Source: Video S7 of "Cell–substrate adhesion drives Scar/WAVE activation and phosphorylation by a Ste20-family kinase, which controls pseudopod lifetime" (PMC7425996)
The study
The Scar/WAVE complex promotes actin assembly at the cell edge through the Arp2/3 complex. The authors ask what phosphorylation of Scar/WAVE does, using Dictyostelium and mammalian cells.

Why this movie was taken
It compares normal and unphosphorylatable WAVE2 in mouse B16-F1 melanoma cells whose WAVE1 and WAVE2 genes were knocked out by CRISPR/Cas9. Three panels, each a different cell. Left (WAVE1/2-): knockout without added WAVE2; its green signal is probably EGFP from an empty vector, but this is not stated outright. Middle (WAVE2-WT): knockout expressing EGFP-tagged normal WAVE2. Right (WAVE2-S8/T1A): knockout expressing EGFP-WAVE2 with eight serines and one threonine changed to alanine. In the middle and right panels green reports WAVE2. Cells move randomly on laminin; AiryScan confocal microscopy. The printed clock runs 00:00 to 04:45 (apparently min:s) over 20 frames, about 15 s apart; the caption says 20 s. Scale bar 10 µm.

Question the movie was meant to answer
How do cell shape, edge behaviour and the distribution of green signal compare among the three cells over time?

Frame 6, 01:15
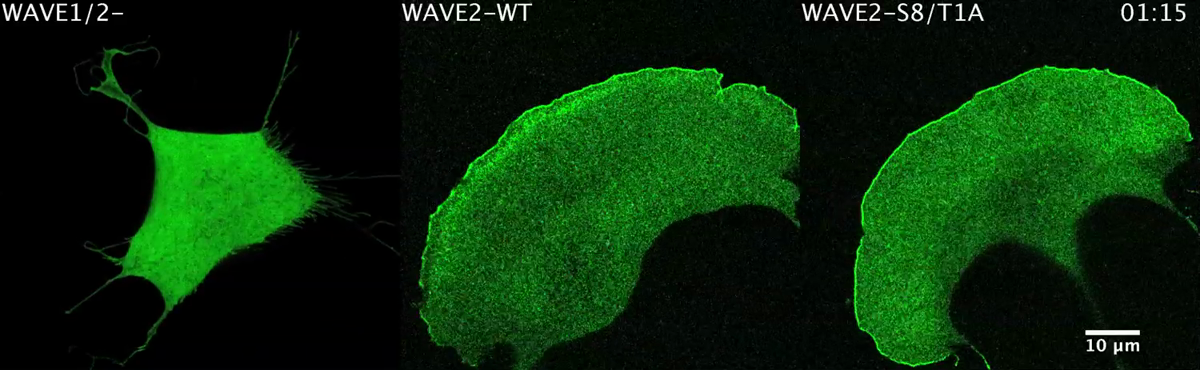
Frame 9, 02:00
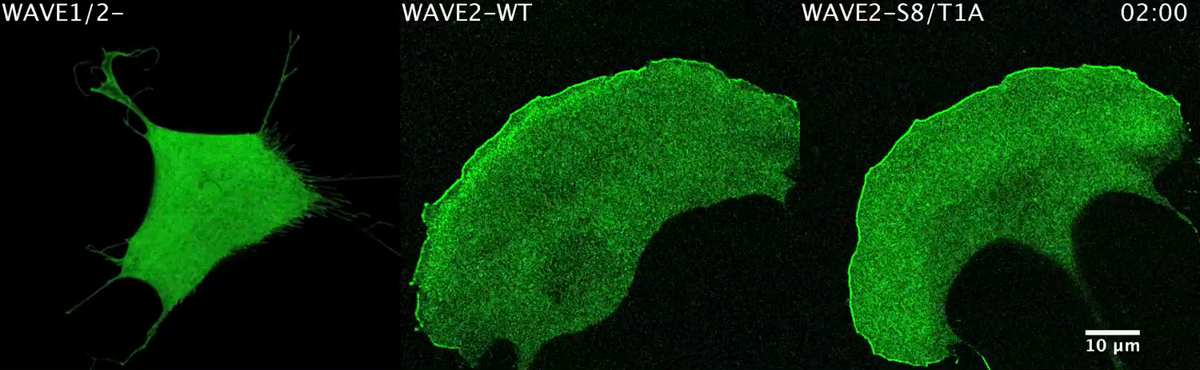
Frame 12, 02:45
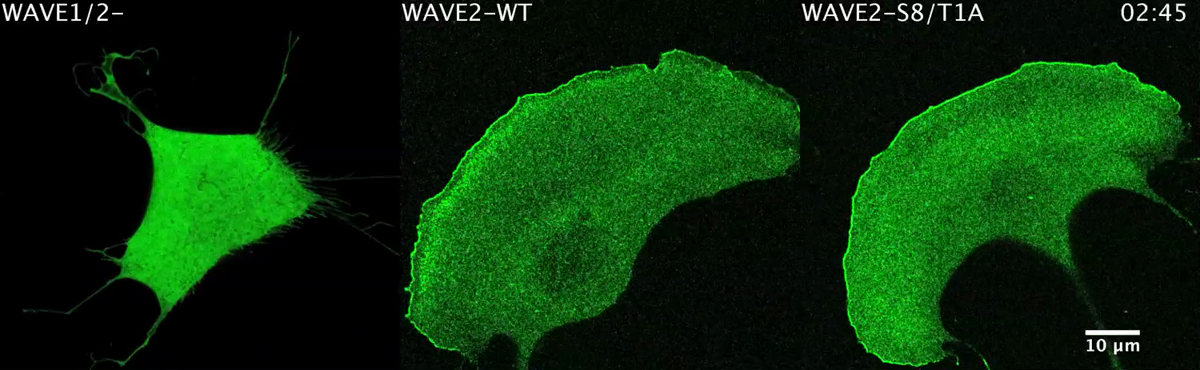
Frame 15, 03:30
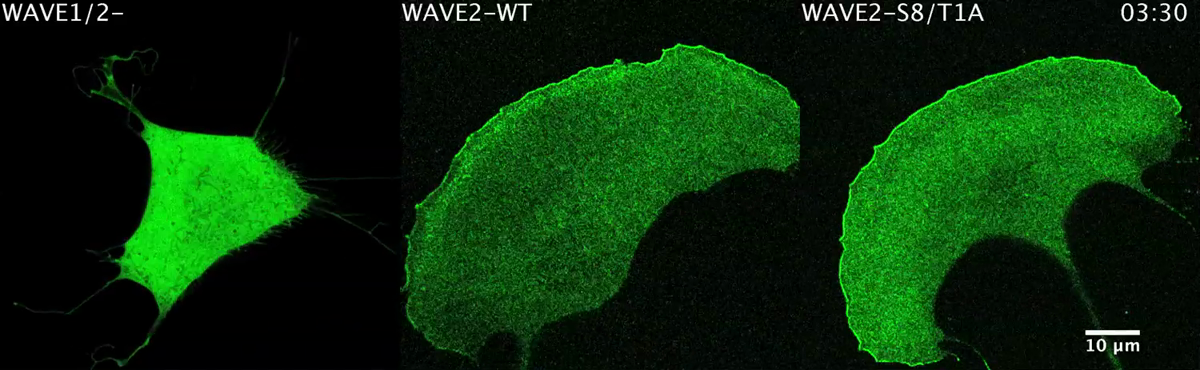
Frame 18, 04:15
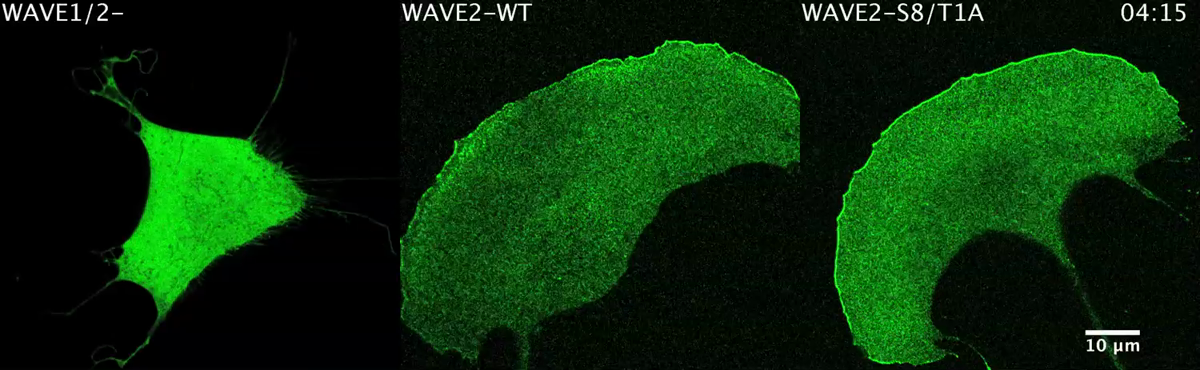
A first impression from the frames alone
Successive kinks in the mutant front travel the same way, from flank toward the top of the fan, at similar speed. Frames: at least three convex corners can be followed across many frames. The first moves along the shoulder in frames 6-12, the second in frames 9-17 and the third in frames 14-20; a lower flank corner also climbs in frames 11-19. Rough contact-sheet estimates give about 3-4 µm/min for the first two, mostly along the edge, while the concave rear moves much less, so whole-cell translation does not explain it. One indentation (frames 6-10) stays nearly still, so the drift is not universal. The earlier notes report sliding but not the shared direction. Known: actin bundles (microspikes) tilted within a lamellipodium drift sideways as they elongate, and protrusion can travel laterally as waves. Inference: the kinks may be tips of similarly tilted microspikes, or boundaries of lateral WAVE waves with a handedness set by how the cell is turning.

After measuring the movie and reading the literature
Mutant front's corners slide one way
In the single cell filmed with unphosphorylatable WAVE2, 9 of 12 tracked corners on the broad front edge slid along it at about 2-4.5 micrometres per minute, all 9 in the same direction, while in the single normal-WAVE2 cell only 4 of 13 slid that fast, two each way.

A lamellipodium is a thin sheet pushed forward by actin. Corners appear on its edge where filament bundles end or where neighbouring stretches advance at different speeds. The first reader saw corners in the mutant WAVE2 cell sliding from the flank up and over the fan.

What cannot be settled comes first. There is one cell per genotype, no actin label and no second B16 movie, so neither a cause, a rule of handedness nor a mutation effect can be tested.

The motion itself is real in this cell. Of 12 tracked corners, 9 slide clockwise at 2.1-4.5 µm/min, 3 are slow and none moves fast the other way; speeds are 25% lower if frames are 20 s apart. Removing the cell's translation and rotation leaves all 9 clockwise. A correlation without tracks exceeds every time-shuffled control over the whole front, though not in its end windows. Twelve analysis settings keep the direction, with one opposite track in one of them. One notch stays nearly still, as the reader noted.

The normal cell is a weaker contrast than it looks. Of its 13 corners only 4 are fast, two each way, showing that the method can see both directions. Yet its overall correlation also leans clockwise.

A further feature is a WAVE2 deficit of 7-12% within about 1 µm behind the corner, compared with ahead, in 9 of 9 moving mutant corners. Random sites reach this in 1-2% of draws, and edge height is similar on both sides. It is not a general rule: one of three slow mutant corners has it, and only two of four moving corners in the normal cell do, both beside a stretch of edge that dims and collapses.

The likeliest cause is ordinary and inferred: microspikes tilted within the lamellipodium slide as they elongate. Microspikes are said to surf along the membrane in a B16-F1 study, and in fibroblasts lateral speed follows retrograde flow and tilt. No bundle was seen, but WAVE2 does not label actin. A lateral WAVE2 or protrusion wave is a serious rival; such waves are known.

The source paper does not report the sliding. Its one figure of these cells shows stills and plots of lifetime, width, perimeter and speed; waves are background only, and the rebuttal passages do not mention it. The nearest opened paper is PMC7296148, where bundles slide along fibroblast edges. What remains new is the shared direction and the WAVE2 deficit in one cell. Many cells imaged with Lifeact and VASP or fascin would decide.

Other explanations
1. Lateral protrusion or WAVE2 wave, about 30%. For: in 9 of 9 mutant movers WAVE2 is lower just behind than ahead, though edge height is about equal; lateral waves are known. Against: the deficit is narrow, with no WAVE2-rich sector beyond about 2 µm; in WT only 2 of 4 movers show it (+0.013 and +0.042 in the two clockwise ones), and those two are neighbours beside the stretch of edge that dims and collapses in frames 17-20, so they are confounded. A moving bundle tip could leave the same gap.
2. Whole-cell translation, rotation or front spreading, under 5%: 9 of 9 movers survive correction and cross the apex rather than diverging from it.
3. Segmentation, gain or frame artefact, under 3%: visible by eye; direction survives changes of threshold and centre. Display dimming in frames 3-5 affects intensity; frames 4-5 were left out of the WAVE2 track profiles.
4. Shared direction is chance in one cell, about 50% for the direction alone. Kinks in one lamellipodium are not independent, and WT is 2 against 2.
5. Effect of the S8/T1A mutation: untestable with one cell per genotype; under 10%.

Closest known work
Nearest: PMC7296148 (opened): lateral drift, tilt and fusion of actin bundles in disk-shaped fibroblasts, 0.16 µm/s, mean tilt 49°. Same: structures sliding along an edge, seen in circular kymographs. Differs: bundles seen directly, about 2-4 times faster, stationary patterned cells, no WAVE. Left as new: in one WAVE2-S8/T1A cell, a shared direction (9 of 12) and a WAVE2 deficit behind the movers (9 of 9).
PMC10047565 (opened in passages): states that microspikes frequently surf along the membrane; a B16-F1 study. No shared direction or WAVE2 asymmetry in passages read.
PMC7239657 (opened in passages): lateral flow of microspikes driven by actin assembly; Ena/VASP loss removes microspikes in B16-F1 without changing WAVE2. No drift direction in passages read.
PMC3914813 (opened in passages): cites lateral waves round spreading cells and bulges that split and travel in different directions. A modelling paper; no WAVE2 pattern at a moving kink in passages read.
PMC3305346 (abstract only): Dictyostelium curvature waves, about 35 µm/min; faster, other organism.
PMC5736583 (abstract only): chiral filopodia rotation in growth cones, not edge sliding.

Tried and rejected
Whole-cell translation and rotation: drift persisted in 9 of 9 movers. Spreading from the apex: rejected. Tilted bundle under kinks: not found, inconclusive. WAVE2-rich sector ahead: not seen beyond about 2 µm. My earlier idea that the WAVE2 deficit sits in a lagging notch: not supported, since relative edge height behind and ahead is about equal. Deficit as a general rule for moving kinks: came out against, 2 of 4 in WT, where random sites also reach that size in 12-14%. Deficit unique to moving kinks: not established, since 1 of 3 slow mutant kinks has it and the static notch is WAVE2-poor in frames 6-9. WAVE2-pattern drift: beyond all 200 shuffles over phi 0-125 and 55-125, but not for -20 to 20 (p 0.92) or 15-60 (p 0.61, opposite sign). Clean mutant-WT contrast: not established. Genotype effect: not testable.

